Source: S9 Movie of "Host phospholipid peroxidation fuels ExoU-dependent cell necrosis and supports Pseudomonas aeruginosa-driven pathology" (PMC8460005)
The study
The authors examine how ExoU, a phospholipase A2-like toxin that Pseudomonas aeruginosa injects into host cells through its Type-3 Secretion System, acts on host cells, and whether host lipid peroxidation plays a part. They use cultured cells, mice and human bronchial organoids.

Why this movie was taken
It is one of a set of six organoid movies (uninfected, exoU-expressing or exoU-deficient bacteria, each with or without the lipid peroxidation inhibitor ferrostatin-1). This one is the exoU-expressing condition (strain PP34) without ferrostatin-1. Organoids were grown from normal human lung tissue next to tumours, microinjected with bacteria plus phenol red to show the injection, and re-seeded in fresh matrix. Single panel: transmitted light in grey, with propidium iodide in orange-red, a dye that enters cells whose plasma membrane is permeabilised. EVOS M7000, 10x, 37°C, one image every 15 min. The printed counter runs from 0 to 690, without a unit; it fits minutes. The delay between injection and frame 0 is not stated. Scale bar 275 µm.

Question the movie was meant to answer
Do the organoid's shape and propidium iodide signal change over time after injection of these bacteria, and if so when and where?

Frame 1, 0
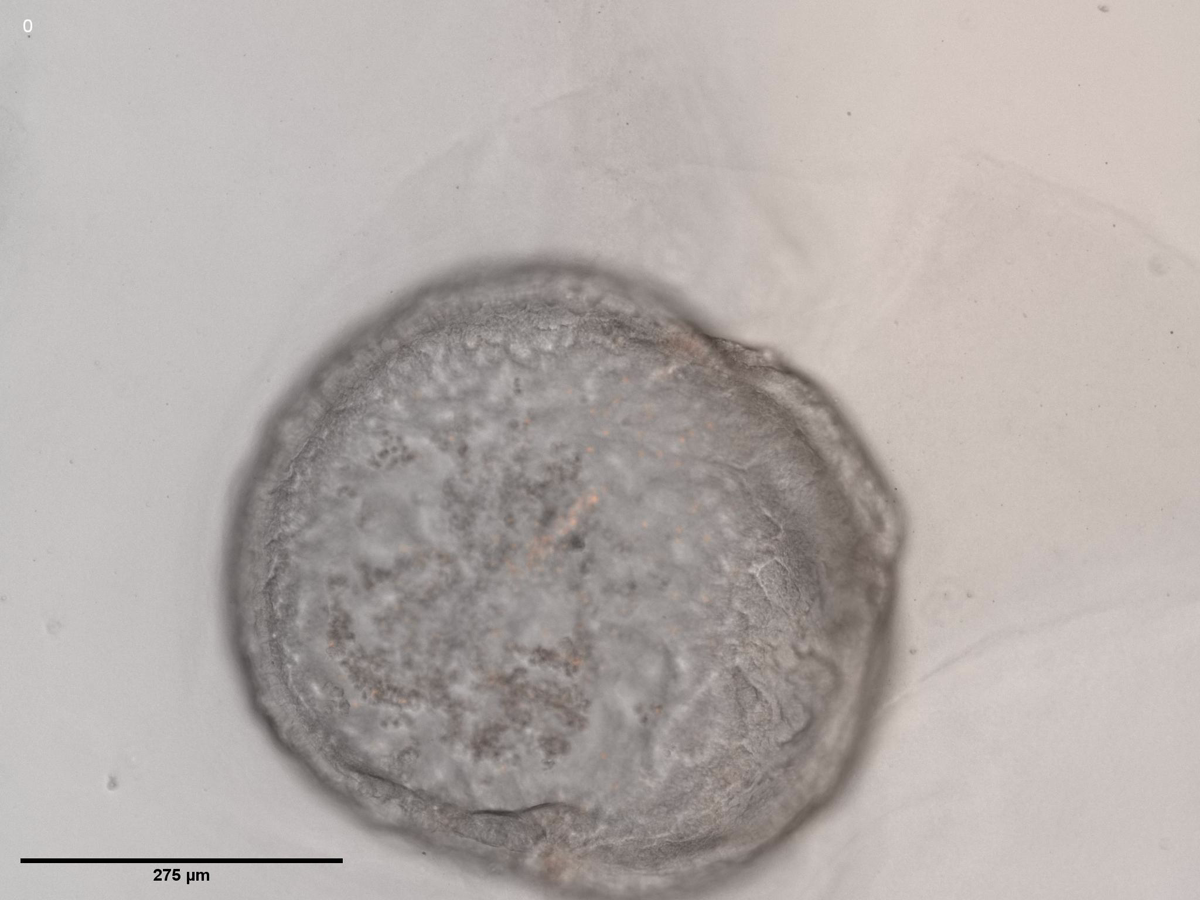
The bronchial epithelium has closed into a fluid-filled cyst about 570 µm across. In airway organoids of this kind, basal cells normally sit against the matrix, while ciliated and secretory cells face the lumen; tight junctions and ion transport keep the cavity sealed and inflated. Microinjection therefore puts *P. aeruginosa* on the apical side, the surface it meets in an airway. After contact, the Type-3 Secretion System can deliver ExoU into the cytosol, where host ubiquitin activates it and it cleaves membrane phospholipids. Released polyunsaturated fatty acids may feed lipid peroxidation, which is left unchecked here without ferrostatin-1. Propidium iodide will report which cells lose their plasma membrane barrier, because it fluoresces strongly only once it reaches nucleic acids.

At this point the epithelium is largely intact: the wall is continuous, rounded and folded in places, and almost all of it excludes propidium iodide. The few labelled sites are scattered puncta, a short streak over the lumen and faint patches at the margin. These are probably cells shed during normal turnover, or damaged by the needle, although early toxin injury cannot be excluded since the delay after injection is unknown. Dark granular clumps are probably luminal debris and mucus; individual bacteria cannot be resolved.

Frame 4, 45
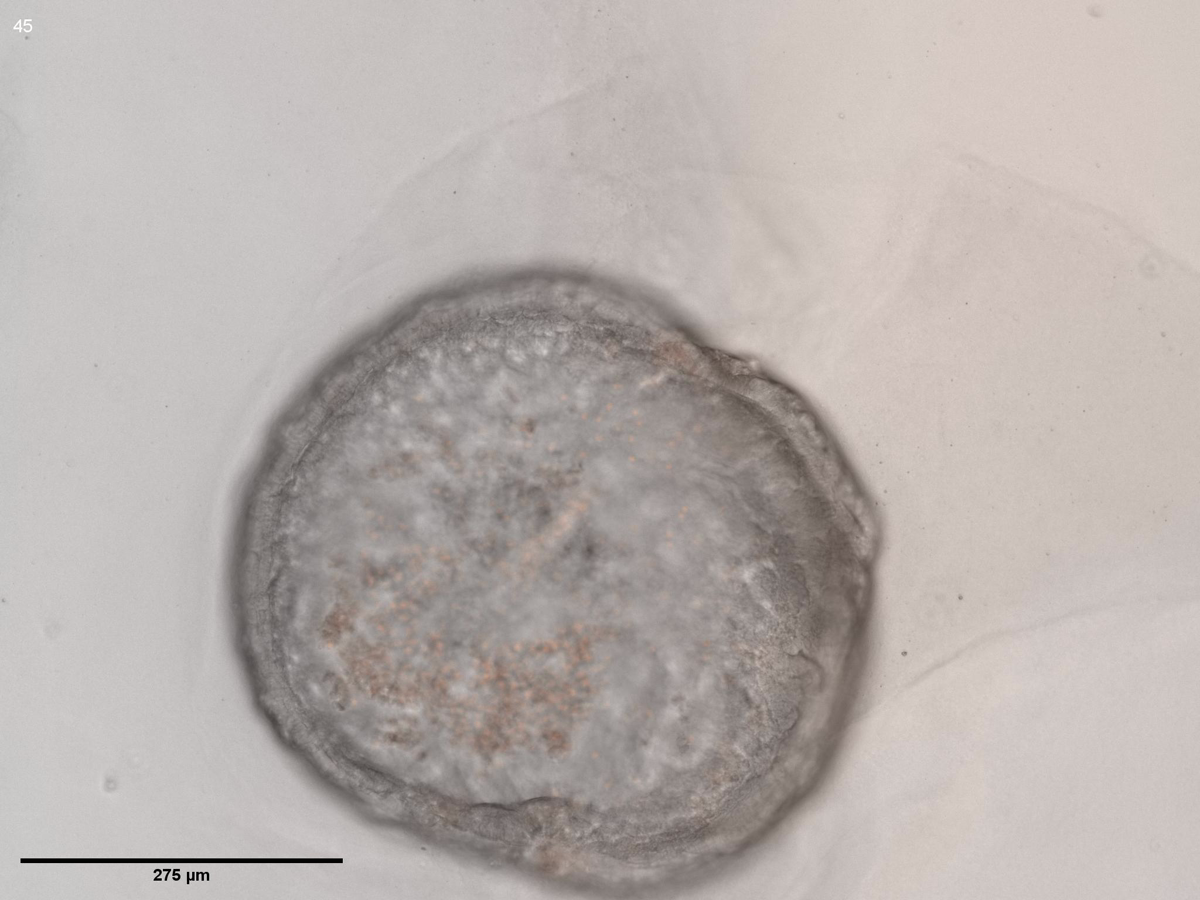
Propidium iodide is now reaching nucleic acid in the granular clumps on one side of the cyst. They begin to label by clock 15 and brighten through 45 into dozens of puncta a few micrometres wide, while most of the surrounding wall still excludes the dye. I called these clumps debris and mucus, but their labelling suggests they include cells or nuclear remnants.

Two explanations fit. ExoU may be permeabilising cells there, as its phospholipase activity breaks down the membrane faster than repair can keep up. Or the dye may only now be reaching cells already dead and shed into the lumen. Because the signal grows on material that was already dark and granular at clock 0, the second remains quite possible.

The organoid also narrows by about 4%, without a visible breach. Slight fluid loss through a weakening barrier, or reduced ion-driven secretion, could do this, as could relaxation after injection. The epithelium as a whole is still holding.

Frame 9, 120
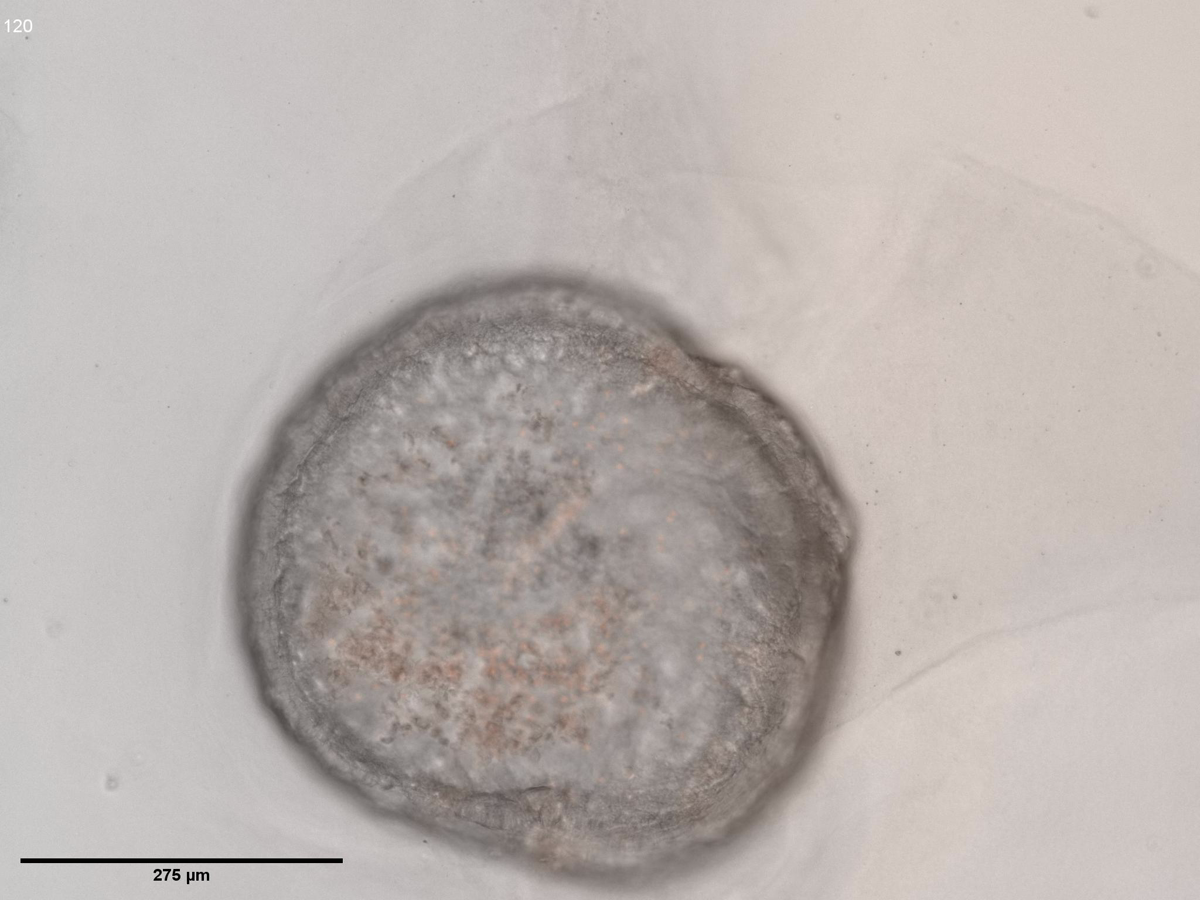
The cyst is slowly losing volume while its epithelium still holds as a continuous sheet. Its width falls by about another 4–5%, to roughly 525 µm, and the loss slows through the interval, from 6–8 µm per 15 minutes at the start to 3–4 µm at the end. A loss that fades this way is what a cyst settling after injection would do, as its wall relaxes or excess fluid escapes until pressure falls. A leak through junctions that ExoU is steadily weakening should instead hold its pace or grow. Falling ion-driven secretion or wall contraction could also contribute.

Propidium iodide labelling rises a little further until about clock 75 and then levels off, still on the clustered puncta, while most of the wall excludes the dye. This plateau favours a limited pool of dead or shed cells that had mostly filled with dye by clock 45, over membrane damage advancing through the epithelium.

Dark granules become more conspicuous among the labelled clumps and toward the cyst centre, many with little dye. They could be mucus, shed cell material or bacterial aggregates, or may simply have come into focus. Widespread ExoU-driven lysis is not yet visible.

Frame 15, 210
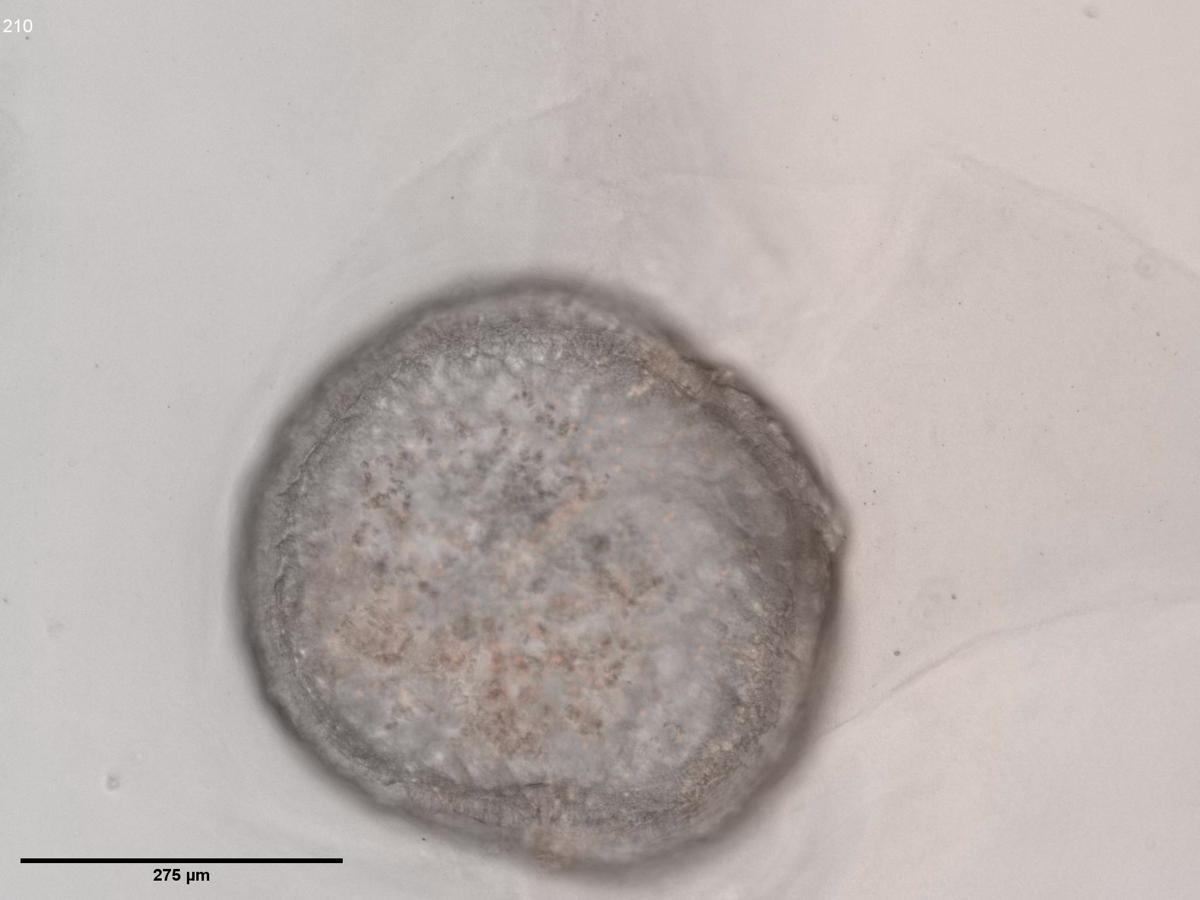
The epithelium is still holding, and the cyst's loss of volume has nearly stopped. Its width falls by only about 1–2% over these 90 minutes, compared with 4–5% over the previous 75, and the wall stays continuous. A progressively failing barrier would be expected to leak at a steady or rising rate, so this further slowing strengthens the case for relaxation after injection, although a small leak balanced by ion-driven secretion would look similar.

Propidium iodide still marks the same clumps and scattered puncta, with no advancing front of labelled cells in the wall. The brightest puncta dim slightly, and the clumps look softer with their dark granules more separate, perhaps because shed material is loosening or settling, though a small focus change could do the same.

If ExoU is already entering cells, too few have lost their membrane barrier to show here. Bacteria may still be multiplying in the lumen or crossing mucus to reach the apical surface, but neither can be seen.

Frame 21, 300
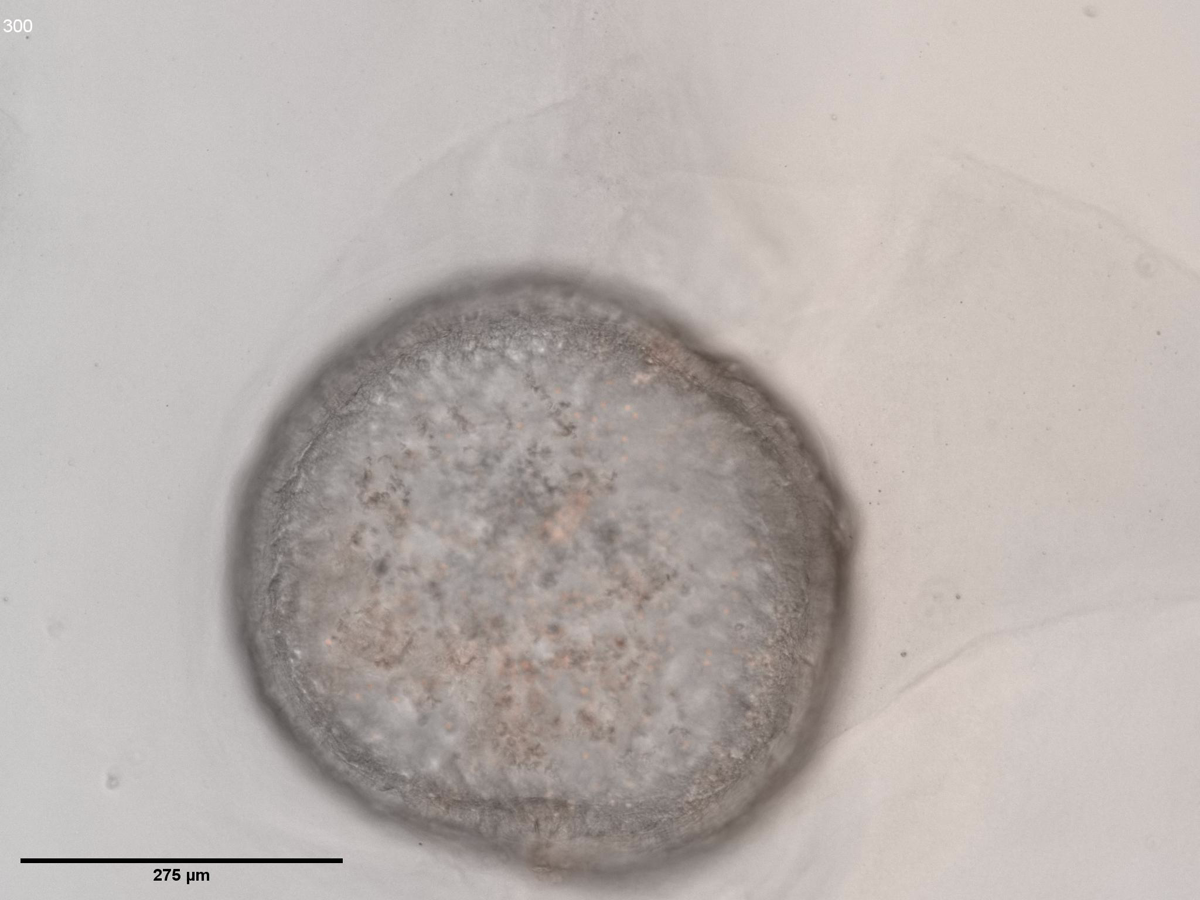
The epithelium is still sealed, and the cyst's slow shrinkage has reversed. Its width rises by about 2–3%, nearly all after clock 255, and the shallow folds along one shoulder smooth out as if the wall were stretched from within. A speck in the matrix beside the flank begins to move outward by clock 285–300, so the wall really is pushing out. Regaining volume requires a barrier that retains fluid, which argues against a worsening leak. Ion-driven secretion, probably chloride followed by water, may again exceed losses. Solutes from bacterial growth or dying luminal cells could also draw water in, and a wall whose tension is falling would bulge at the same pressure.

Propidium iodide still labels no continuous stretch of wall. The labelled clumps have dimmed slightly, while the short streak over the lumen brightens from about clock 285, so a few more nuclei there have probably become accessible just as swelling starts. ExoU may already be acting on membranes, but it has not yet caused widespread permeabilisation.

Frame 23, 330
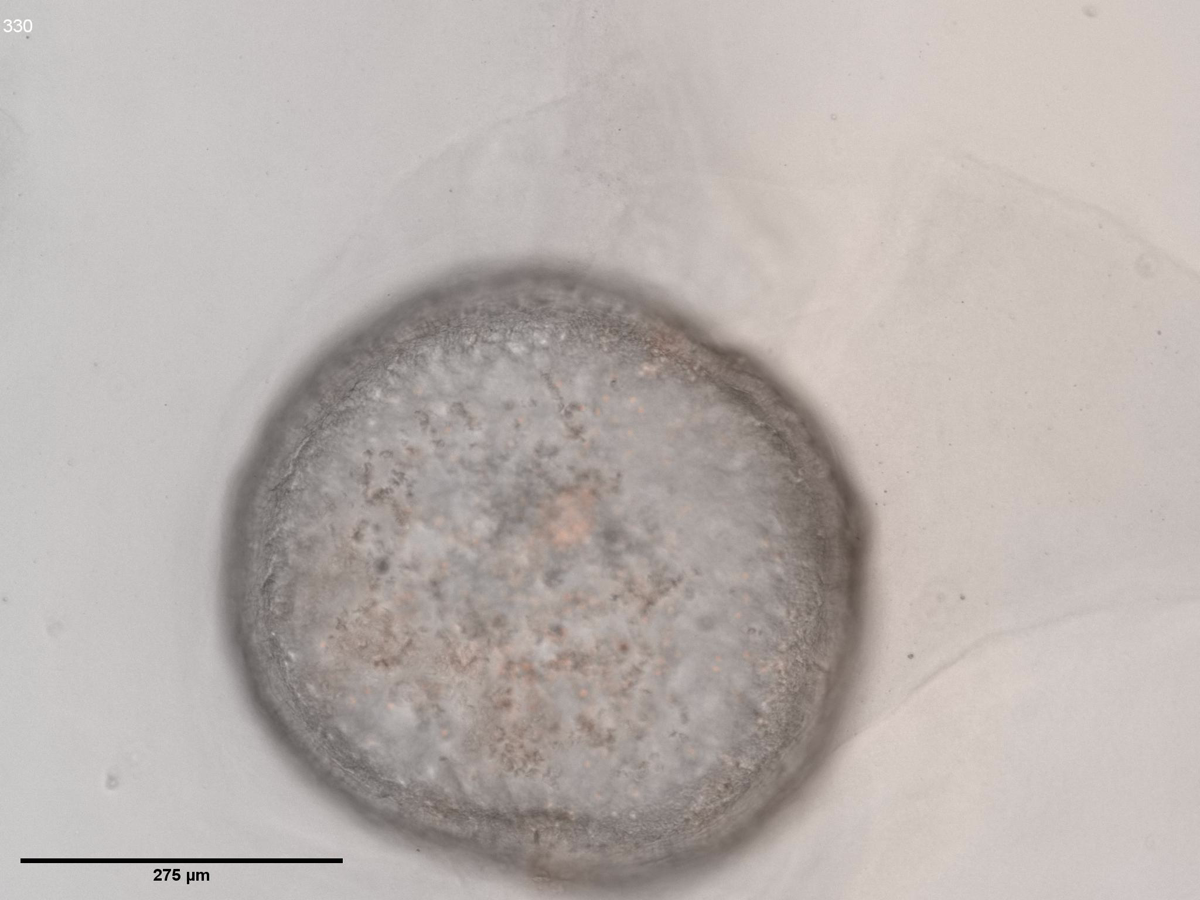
The cyst is now swelling in earnest, so its epithelium must still be sealed well enough to hold fluid under pressure. Its width grows by roughly 3% in 30 minutes, faster than over the previous 90, to about 550 µm, close to its starting size. Specks in the matrix beside the bulging flank are pushed further outward with it.

Ion-driven secretion is a likely source of the fluid. Inhaled pathogens trigger airway liquid secretion in pigs with working CFTR (PMC5629252), although one *P. aeruginosa* toxin, Cif, reduces CFTR-mediated chloride secretion (PMC3063759). Osmolytes from bacterial growth or a softening wall could also contribute, and the frames cannot separate these.

The propidium iodide streak over the lumen broadens into a softer patch, and its summed signal roughly doubles. Loss of focus would only spread the same signal, so more nuclei are probably becoming accessible there, although the softness may come from the inflating wall. The rest of the wall still largely excludes the dye, so widespread ExoU-driven lysis is not yet visible.

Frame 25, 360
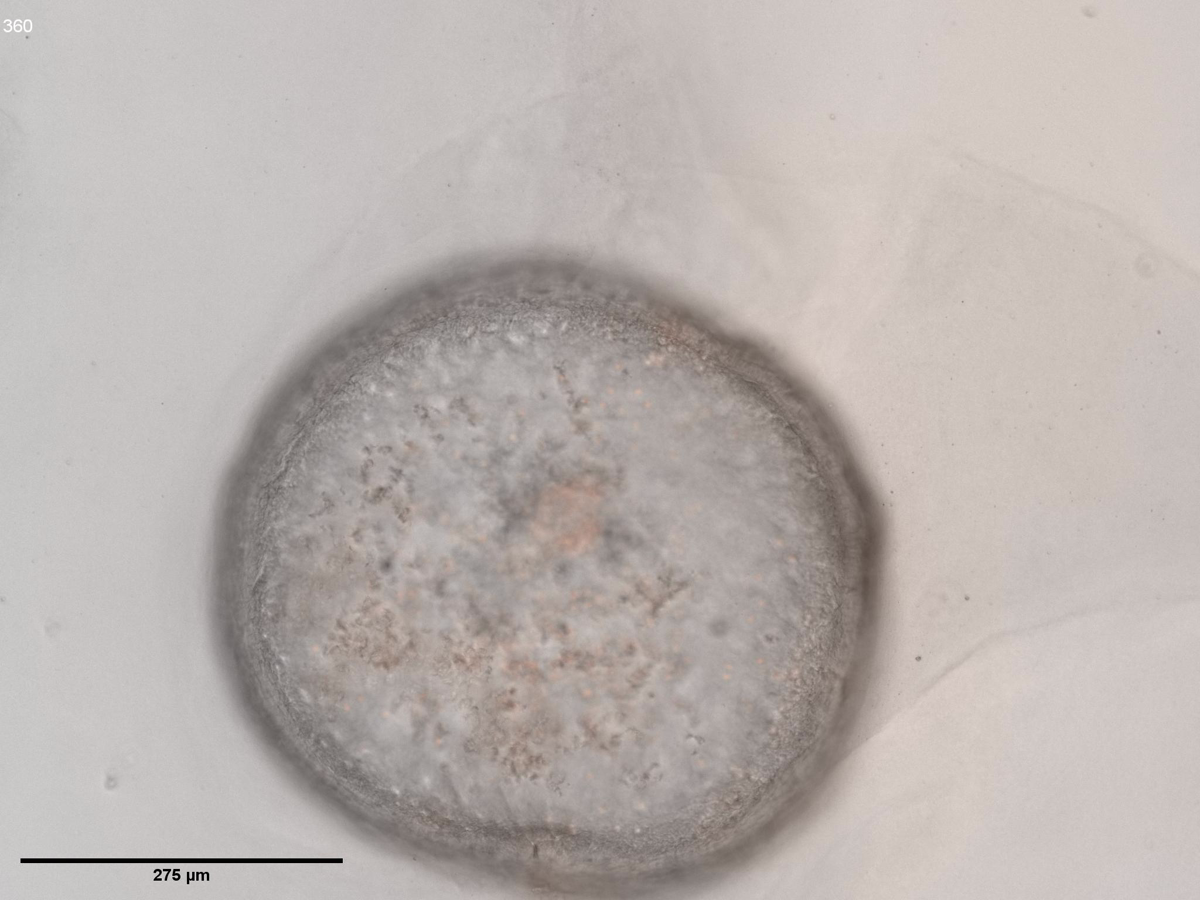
The cyst keeps inflating at a steady pace and has now passed its starting size by most measures, so its epithelium still holds fluid in. Its width grows by about another 4%, to roughly 575 µm, and specks in the nearby matrix are again pushed outward. If the cyst swells equally in all directions, that is about 12% more volume in 30 minutes. Growth back to and beyond the starting size means that simply regaining the lost fluid no longer explains the swelling; net fluid entry continues, probably through ion-driven secretion or an osmotic load in the lumen.

The wall gains area too fast for cell division to account for it. Its cells are probably flattening and unfolding, as the notch on one shoulder smooths out. This stretch could load junctions and membranes that ExoU may already be weakening.

The propidium iodide patch over the lumen grows wider and more diffuse while its summed signal rises by more than half again. Blurring may soften its outline, but the gain means that more nuclei have become accessible. No continuous stretch of wall takes up the dye elsewhere.

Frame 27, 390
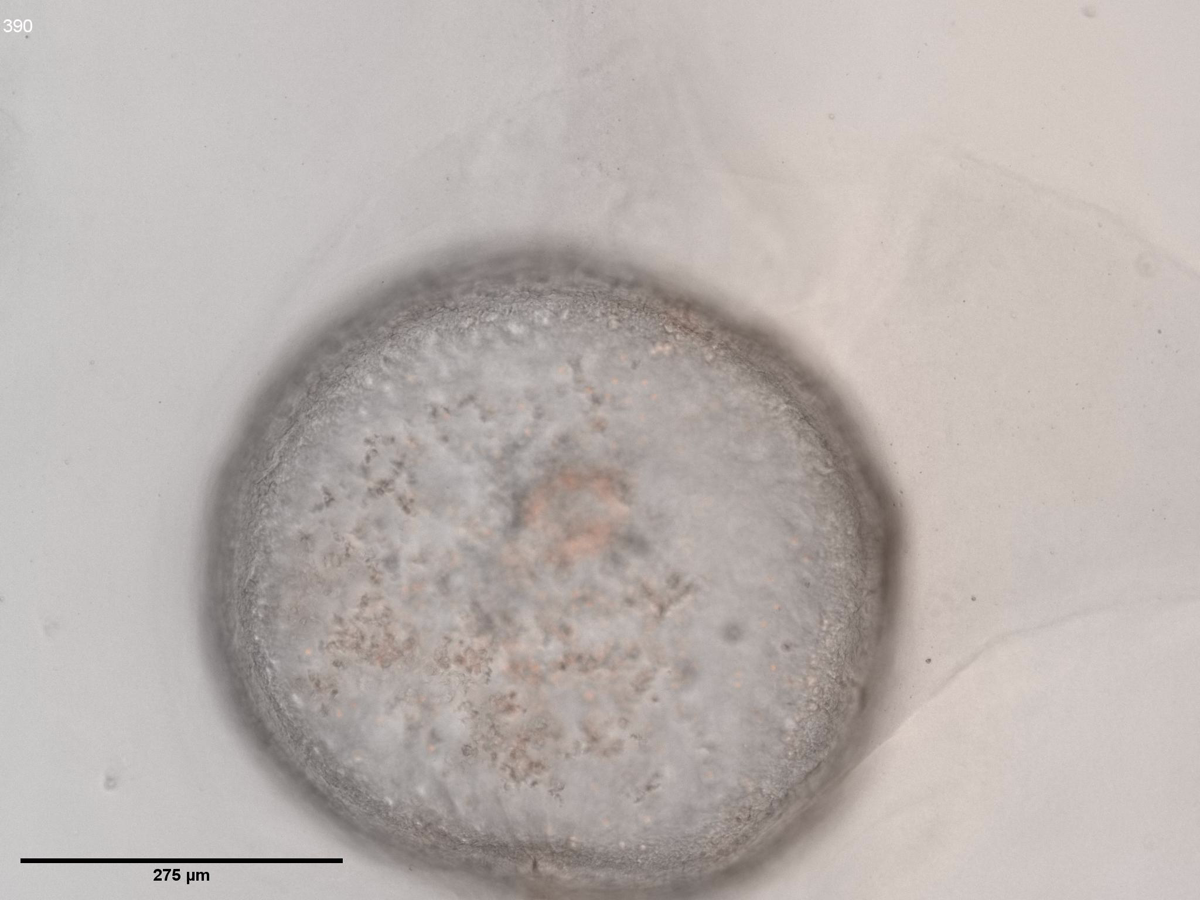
The epithelium is still inflating without a visible break, so its junctions continue to hold back luminal fluid under load. The cyst's width rises by about another 4%, to roughly 595 µm, the pace holding through both 15-minute steps, and the matrix specks are again pushed outward. The shoulder notch is now almost flat, so the wall is using up its slack. Further expansion would probably have to come from flattening and stretching cells, which would strain membranes that ExoU may already be damaging.

The propidium iodide patch over the lumen opens into a ring tens of micrometres across with a paler centre. It widens far more than the cyst itself, and its summed signal nearly doubles, so neither passive stretching of the wall nor blurring of a fixed patch explains it. Cells around an older dead patch are probably becoming permeable while its middle is shed or loses signal. A dead patch tearing open at its centre would also leave a ring. Elsewhere the label stays in scattered puncta, with no spreading front.

